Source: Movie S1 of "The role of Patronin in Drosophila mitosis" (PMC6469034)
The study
The authors use cultured Drosophila S2 cells to ask where Patronin, a protein of the CAMSAP family that binds microtubule minus ends, is found during mitosis and what it does in the spindle. They use tagged proteins, fixed and living cells, and RNAi.

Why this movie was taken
Fixed cells give only snapshots, so the authors filmed living cells to follow Patronin over time. This is one S2 cell in prometaphase with no RNAi mentioned. Green is Patronin-GFP (by the paper's default, isoform I), made from a copper-inducible promoter. The cell lines described also carry Cherry-tubulin; the caption names only green, so the faint red seen in the frames is probably tubulin, but this is not stated. The paper says chromosomes appear as non-fluorescent dark spots; not every dark spot need be a chromosome. Single panel, confocal microscope, 63x oil lens, cells on concanavalin A-coated coverslips. Scale bar 5 µm. The caption mentions a min:sec clock, but none is visible in the first and last frames; the frame interval is not given.

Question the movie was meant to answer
Where is Patronin-GFP in a living prometaphase cell, and does its distribution change with time?

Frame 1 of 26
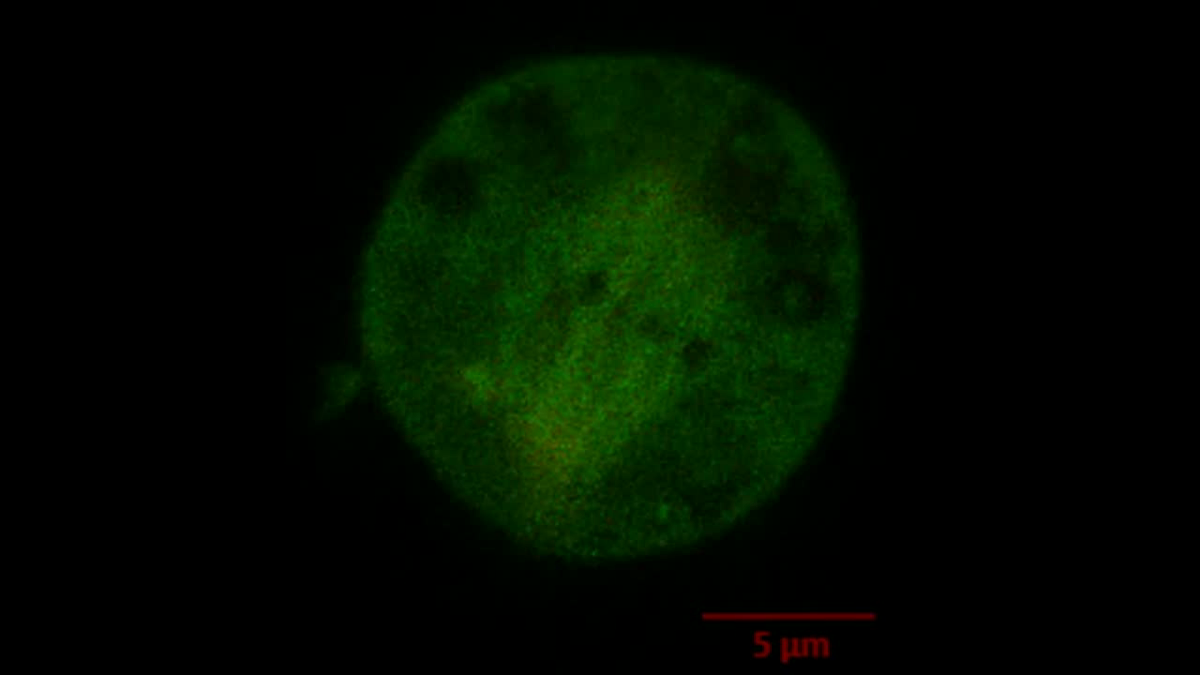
This is a single S2 cell, rounded for mitosis to about 14 µm across, building the bipolar spindle that must capture and align its chromosomes. Spindle microtubules grow at their plus ends, while many minus ends gather toward the poles and others lie within the spindle body, where they need protection. Work in S2 cells shows that Patronin binds minus ends and shields them from depolymerization by the kinesin-13 KLP10A, which helps set spindle length. The movie asks where Patronin sits in living prometaphase and whether that pattern shifts.

At this moment Patronin-GFP is spread through the cytoplasm but moderately enriched in a broad, oblique band across the cell. The second signal, probably Cherry-tubulin, is faintly strongest toward the two ends of that band, suggesting a bipolar spindle with its poles there. Patronin shows no sharp polar focus and no resolved fibres. The enrichment could therefore be protein bound to many scattered minus ends, or partly soluble protein held in the spindle region, which in fly cells is surrounded by membranes. Small dark spots within the band may be chromosomes excluding Patronin, and they are not in a clear plate, as expected for prometaphase. Larger dark areas near the cortex are more likely vesicles or other organelles.

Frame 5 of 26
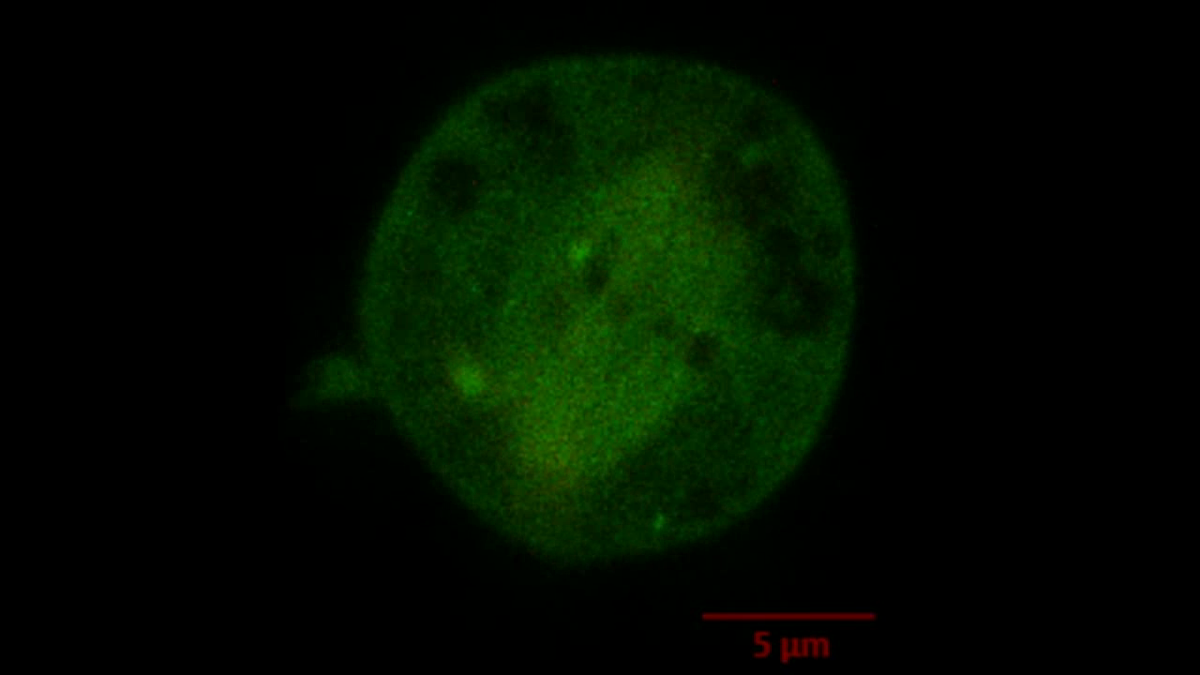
The spindle keeps its overall organisation while Patronin-GFP becomes locally concentrated in a few foci. A patch beside the spindle, near its lower pole, sharpens by frame 3 and then persists. It carries some of the probable tubulin signal, so it could be a small cluster of minus ends or an extra microtubule-organizing site, though an aggregate of overexpressed Patronin is also possible. A second focus, about 0.5 µm long, appears in a single step at frame 5, next to a dark spot on the spindle's flank. The probable tubulin signal shows a fibre running from beside this spot toward the upper pole, most of it without extra Patronin. The focus could therefore be Patronin starting to collect at the chromosome-facing end of an existing bundle, although its suddenness would also fit a structure drifting into the confocal plane.

Diffuse enrichment still fills the spindle with no sharp polar focus, so most Patronin there remains dispersed. The dark spots barely move and lie in a loose row across the spindle's middle. If they are chromosomes, they are closer to alignment than my first note implied, and no segregation has begun.

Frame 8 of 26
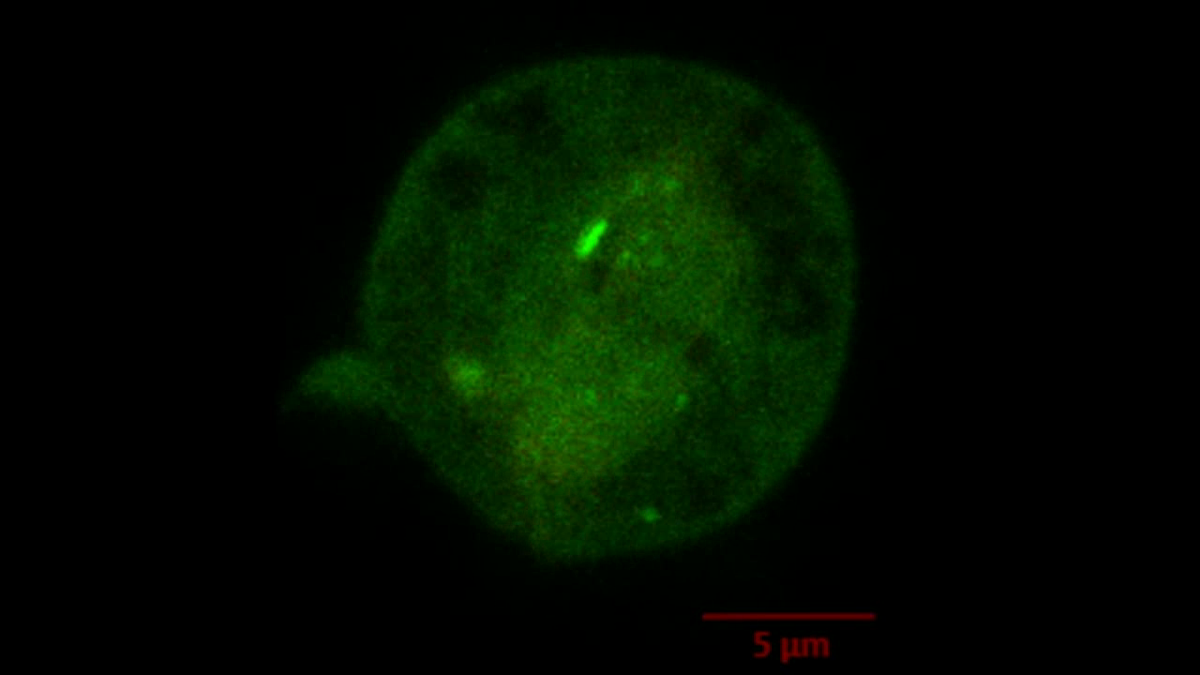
Patronin is now gathering on discrete structures within the spindle. The focus on the spindle's flank brightens strongly over frames 7 and 8 into a rod about 1.2 µm long, lying roughly along the spindle axis beside a dark spot that may be a chromosome. Frame 6 only repeats frame 5, so there was no real pause before this rise.

The rod lies on the tubulin fibre that was already there at frame 5, and that fibre continues toward the upper pole beyond the rod's tip. The tubulin signal on it does not increase as Patronin does. This favours Patronin loading onto one end of an existing bundle, perhaps where many staggered minus ends lie near a chromosome, over an aggregate or a bundle drifting into focus.

In frame 8, fainter puncta appear in both half-spindles, mostly in the upper one. They may be smaller minus-end clusters, but some dark spots fade at the same time, so a focal shift may contribute. Diffuse Patronin still fills the spindle, without a sharp focus at either pole.

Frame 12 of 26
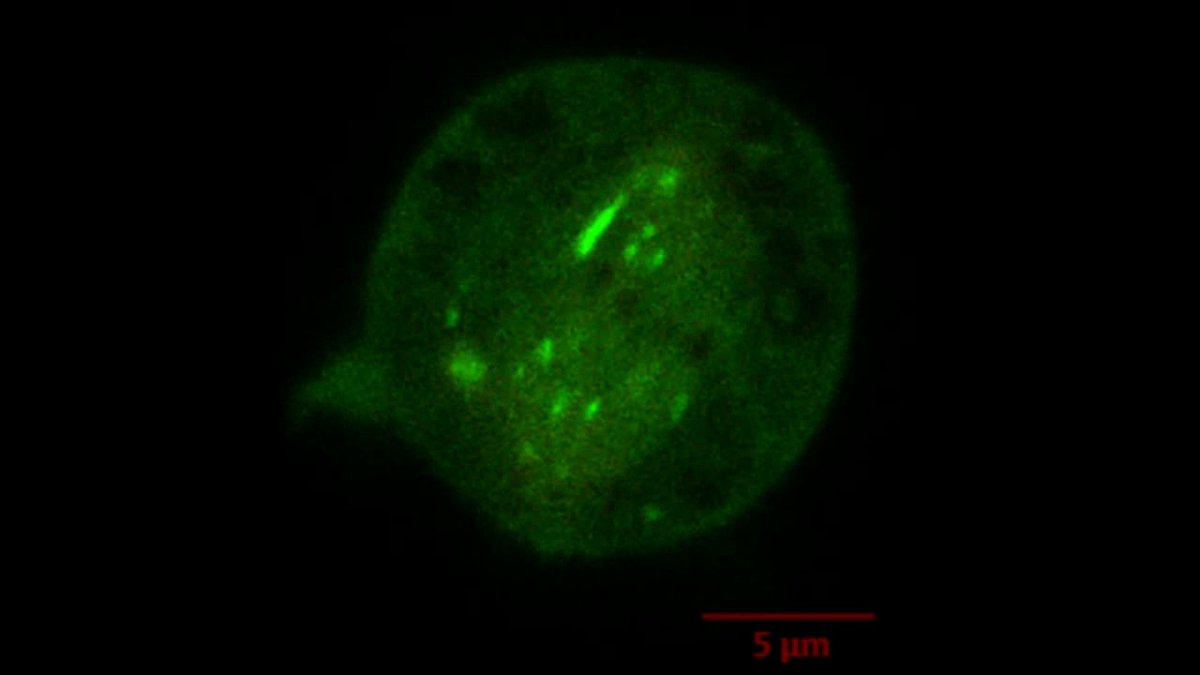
Patronin continues to move onto discrete structures, now in both half-spindles. The rod lengthens from about 1.2 to 1.9 µm at half its peak brightness: its end beside the dark spot stays put while the other extends and tapers toward the upper pole. The tubulin fibre along this path was already present, beyond the rod's tip, before Patronin reached it. So the growth seen here is probably Patronin advancing along an existing bundle, not a new microtubule bundle elongating. Other work on S2 prometaphase describes the same behaviour: bright Patronin-GFP appears on short bundles near chromosomes and extends poleward along pre-existing bundles, probably kinetochore fibres (PMC9323100). If the dark spot is a chromosome, this bundle could be one.

The upper half-spindle's puncta brighten almost in place, and new, often axis-aligned ones appear in the lower half, flanking the row of dark spots. Their persistence weakens the focal-shift explanation and suggests local minus-end clusters gaining Patronin. The patch beside the spindle also brightens while its tubulin signal stays level, and a new spot appears near it, so loading is not spindle-exclusive.

Frames 8–9 and 10–11 are repeats, so the stepwise pace is not biological. Neither pole gains a sharp focus, and no chromosome separation is visible.

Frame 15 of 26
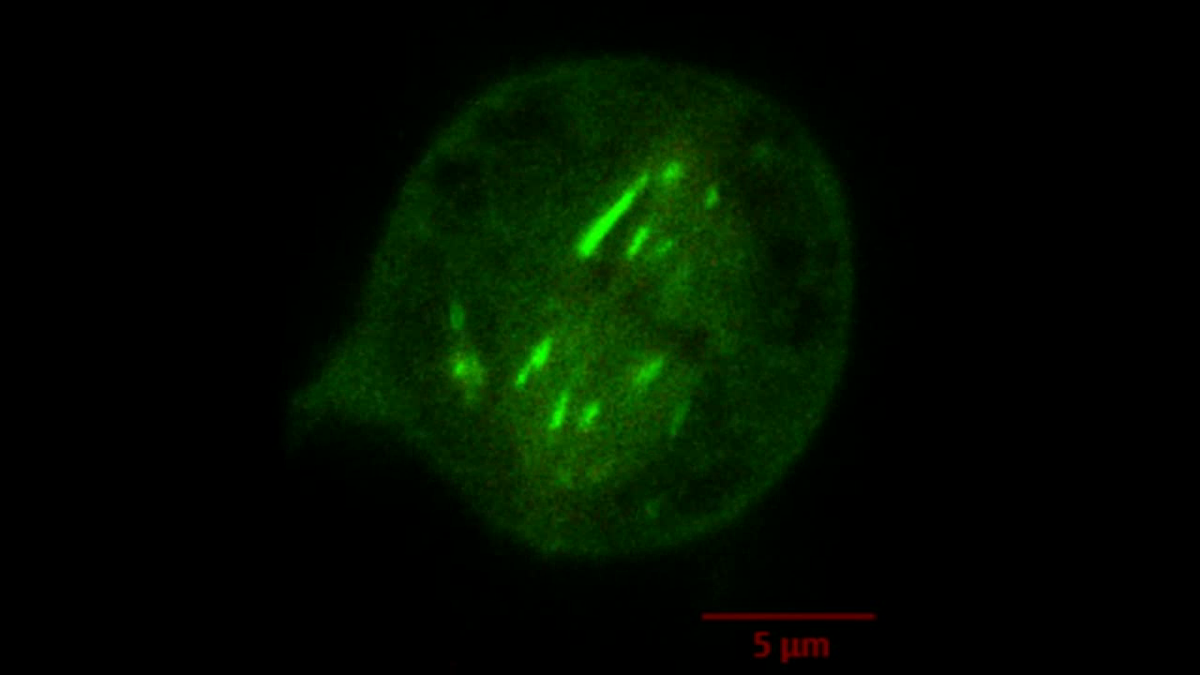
Patronin is spreading along spindle-aligned tracks in both half-spindles, turning isolated puncta into rods. The first rod grows from about 1.9 to 2.5 µm, again with its broad end anchored near the central dark row and its tapered end advancing toward the upper pole along the tubulin fibre there, whose own signal stays level. Beside it, two neighbouring puncta become one short rod. In the lower half, another pair elongates until the two lie almost end to end, together spanning about 1.9 µm, while a streak closer to the dark row strengthens.

This parallel layout in both halves is what kinetochore fibres would give, though no kinetochore marker confirms it. A single cluster of minus ends pushed poleward should leave its starting point, yet Patronin remains along the whole rod. The bundle therefore probably offers staggered minus ends, perhaps from microtubules branching within it, or Patronin binds along the microtubule sides.

Both pole regions still lack a sharp focus, and the dark row has not split, so the cell appears still to be in prometaphase or early metaphase.

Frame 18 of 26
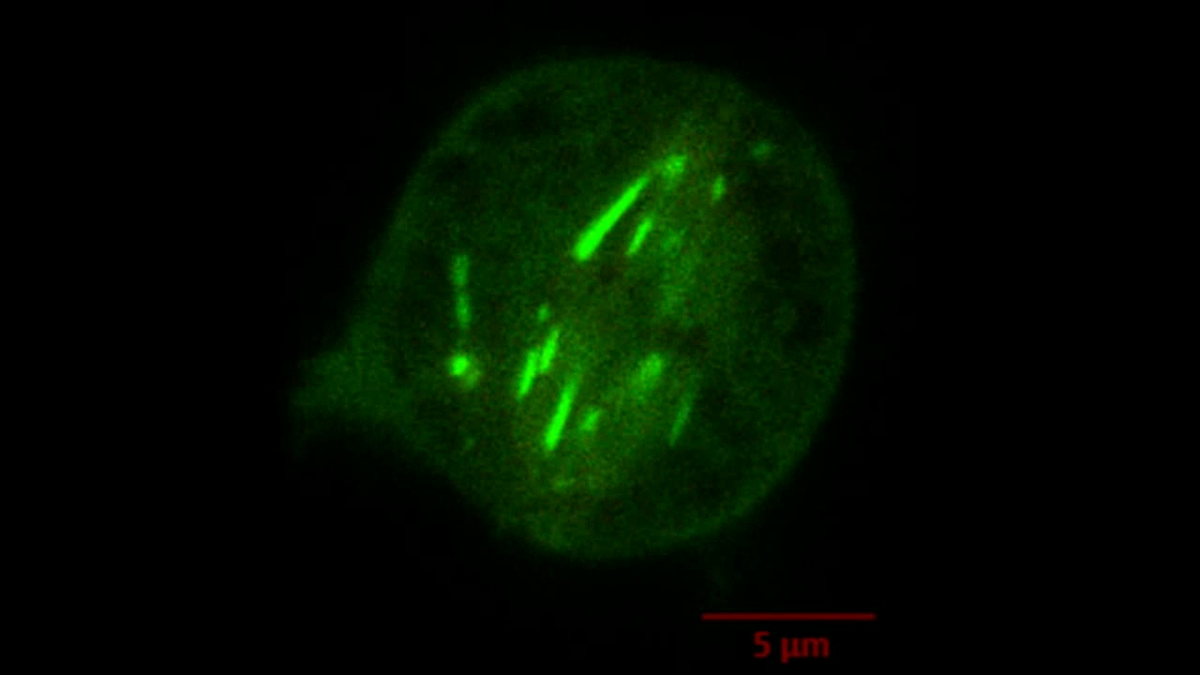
Patronin keeps lengthening tracks in both half-spindles, and the amount concentrated on bundles rises by at least two fifths over this interval. The first rod grows steadily from about 2.5 to 3.1 µm, its tip nearing a punctum close to the upper pole. One lower rod doubles from about 1.1 to 2.2 µm. It extends at both ends, and its brighter end faces the pole, unlike the first rod. This weakens a simple model of one-ended growth away from chromosomes. Patronin may instead be loading along existing bundles whose minus ends are staggered, though tilting into focus could add apparent length.

The lower pair that lay almost end to end now resolves into two parallel, staggered rods, as neighbouring bundles would. A new punctum appears between this pair and the chromosome row.

Outside the spindle, a segmented streak brightens about threefold, extending from near the compact Patronin patch, probably along microtubules there. Other puncta blur, perhaps leaving focus. Neither pole gains a sharp focus, and the dark row shows no separation.

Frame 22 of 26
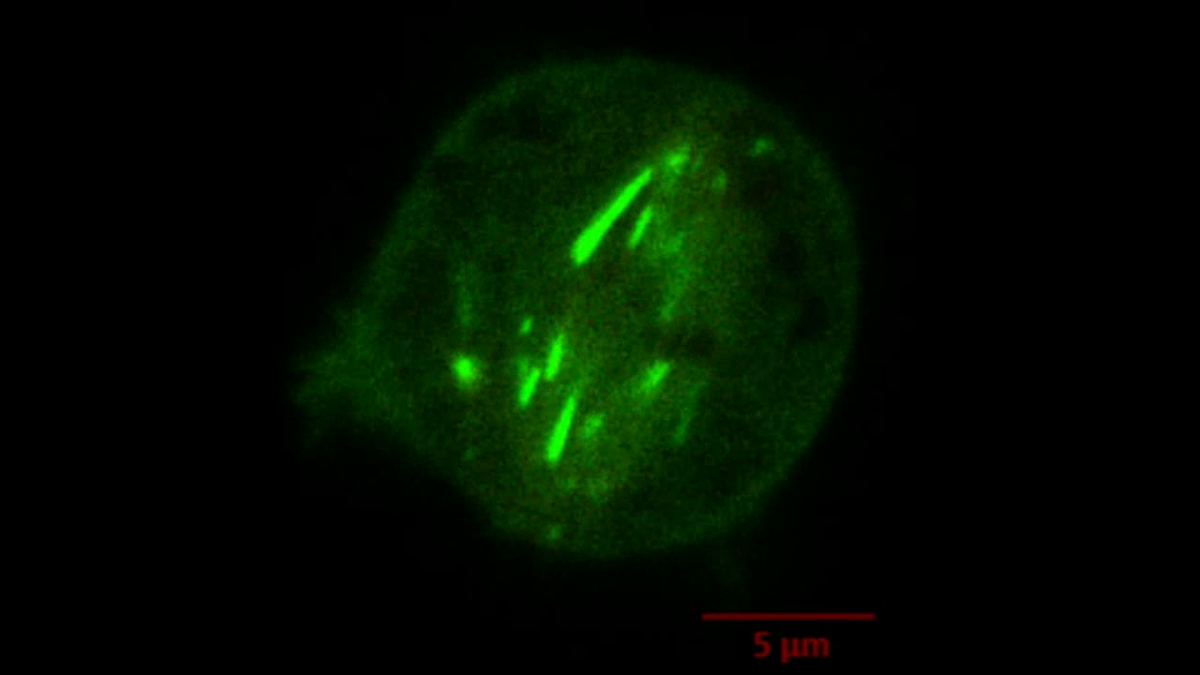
Several Patronin-bearing bundles now shift along the spindle axis while Patronin loading slows but does not stop. The longest lower rod moves about 0.3 µm toward its pole while staying near 2.2 µm, and the short upper rod drifts roughly 0.2 µm toward the opposite pole. Movement in opposite directions with a still cell outline argues against whole-cell drift. It would fit poleward flux, the steady poleward movement of tubulin within spindle microtubules known in S2 spindles (PMC3080273), though slight spindle elongation or tilt remains possible.

The first rod keeps growing, from about 3.1 to 3.5 µm, at both ends: its tip advances about 0.3 µm poleward and its broad end about 0.15 µm toward the chromosomes. Anaphase would probably pull that end poleward, so this looks like continued attachment and Patronin loading.

The punctum between the lower pair and the chromosomes moves about 0.6 µm outward, away from the spindle axis. On the spindle's far side, a blurred patch sharpens into a rod while a hazy streak across a dark spot from it narrows, as paired kinetochore fibres might. The track outside the spindle fades, through release or defocus. Neither pole gains a sharp focus.

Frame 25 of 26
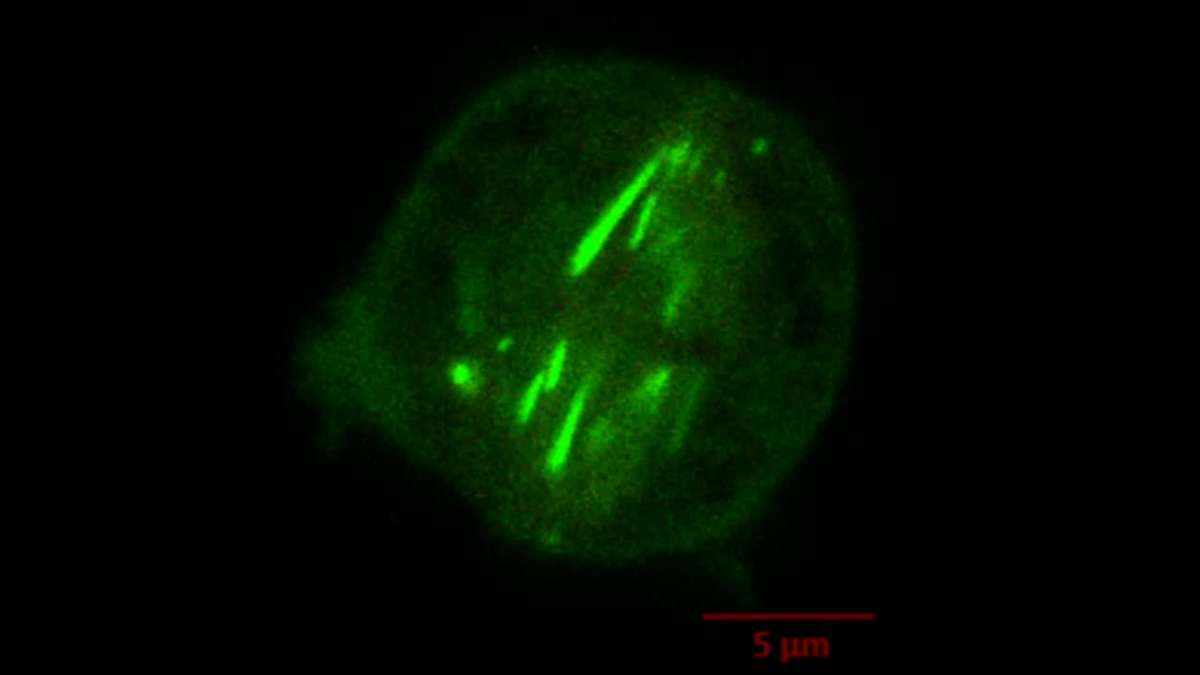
Patronin continues to extend along spindle bundles in both halves. The first rod grows at its earlier pace, from about 3.5 to 4.1 µm: its tip advances about 0.3 µm to meet the punctum near the upper pole, while its broad end advances a similar distance toward the chromosomes. The longest lower rod lengthens from about 2.3 to 2.8 µm, mostly by extending a thin tail toward the chromosomes as its bright end creeps poleward. Growth in both directions fits Patronin loading onto bundles with staggered minus ends or along their sides, combined with poleward sliding, although bundles tilting into focus could contribute. The tubulin-marked spindle is now roughly 1.5 µm longer than at frame 1, mainly through outward movement of its upper end, so slow elongation or levelling of the spindle probably also carries upper rods outward.

The staggered lower pair shifts poleward, the outer rod by about 0.4 µm, and the two close up. The nearby punctum continues outward by about 0.9 µm, toward the compact patch, perhaps carried along a microtubule. The track outside the spindle sharpens slightly and then dims again, which does not separate defocus from release.

Patronin now runs close to the upper pole without forming a compact polar focus, as described in other S2 prometaphases, where the bright signal stops just short of the poles (PMC9323100). Chromosome separation remains undetected.

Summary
A bipolar spindle needs stable microtubule minus ends, and other S2 work shows that Patronin binds and protects them from KLP10A. The frame interval is unknown and ten of the 26 frames repeat the one before, so times are frame numbers. At frame 1, Patronin-GFP is mostly diffuse, moderately enriched across the spindle. Foci sharpen by frame 5, and by frame 8 one has become a 1.2 µm rod beside the presumed chromosomes. By frame 15, Patronin marks several spindle-aligned rods in both half-spindles. The first rod then grows steadily, to about 2.5 µm at frame 15, 3.1 µm at frame 18 and 4.1 µm at frame 25, when it nearly reaches the upper pole. Lower rods double by frame 18, and from then on rods in the two halves also shift poleward in opposite directions. The probable tubulin fibre beneath the first rod is visible by frame 5, ahead of Patronin, and does not brighten, so Patronin is probably loading onto existing bundles, at staggered minus ends or along their sides. The spindle meanwhile lengthens by roughly 1.5 µm, and focal changes or tilt may add some apparent growth. I detected no chromosome separation, so the cell remains in prometaphase or early metaphase.

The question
Patronin-GFP occupies the cytoplasm and the spindle region, and its distribution clearly changes: it moves from diffuse enrichment (frame 1) to puncta and one rod (frame 8), then to axis-aligned rods in both half-spindles (frames 15, 18 and 25), while the cytoplasm outside the spindle dims by up to about a quarter. It does not form a compact focus at either pole, and rods largely spare the central chromosome row. A patch outside the spindle persists and doubles its Patronin at constant tubulin signal. The movie answers both parts clearly at the level of pattern, for one cell. What Patronin binds is answered in part: the first rod follows a pre-existing tubulin fibre, but the signal is too faint to confirm one under every rod, and no kinetochore marker is present. Later S2 work describes the same poleward spread along pre-existing bundles, probably kinetochore fibres, argues against an overexpression effect, and proposes that Patronin may unmask its GFP on binding (PMC9323100). This movie cannot separate unmasking from recruitment.

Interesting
1. Rod polarity differs. The first upper rod is broadest near the chromosomes, whereas the longest lower rod is brightest toward its pole (frames 18 and 25). Minus ends may be distributed differently in different bundles. Confidence is moderate, since tilt could mimic it. Z-stacks with kinetochore and plus-end markers would test this.

2. Rods move poleward while also extending toward chromosomes (frames 18 to 25). Poleward sliding plus fresh loading could explain this, with spindle lengthening adding to the shift in the upper half. Confidence is low to moderate. Photobleaching marks on rods and tubulin, with and without KLP10A or augmin RNAi, would separate sliding from loading.

3. A cortical protrusion grows beside the persistent extra-spindle Patronin patch throughout the movie, from about 2 µm² at frame 1 to 3.6 µm² at frame 8 and 6.5 µm² at frame 25. Microtubules organized at the patch might influence the cortex, or the two may be neighbours by chance. The protrusion is clear; the link is a guess. Filming actin and tubulin in many cells, and ablating the patch, would test it.

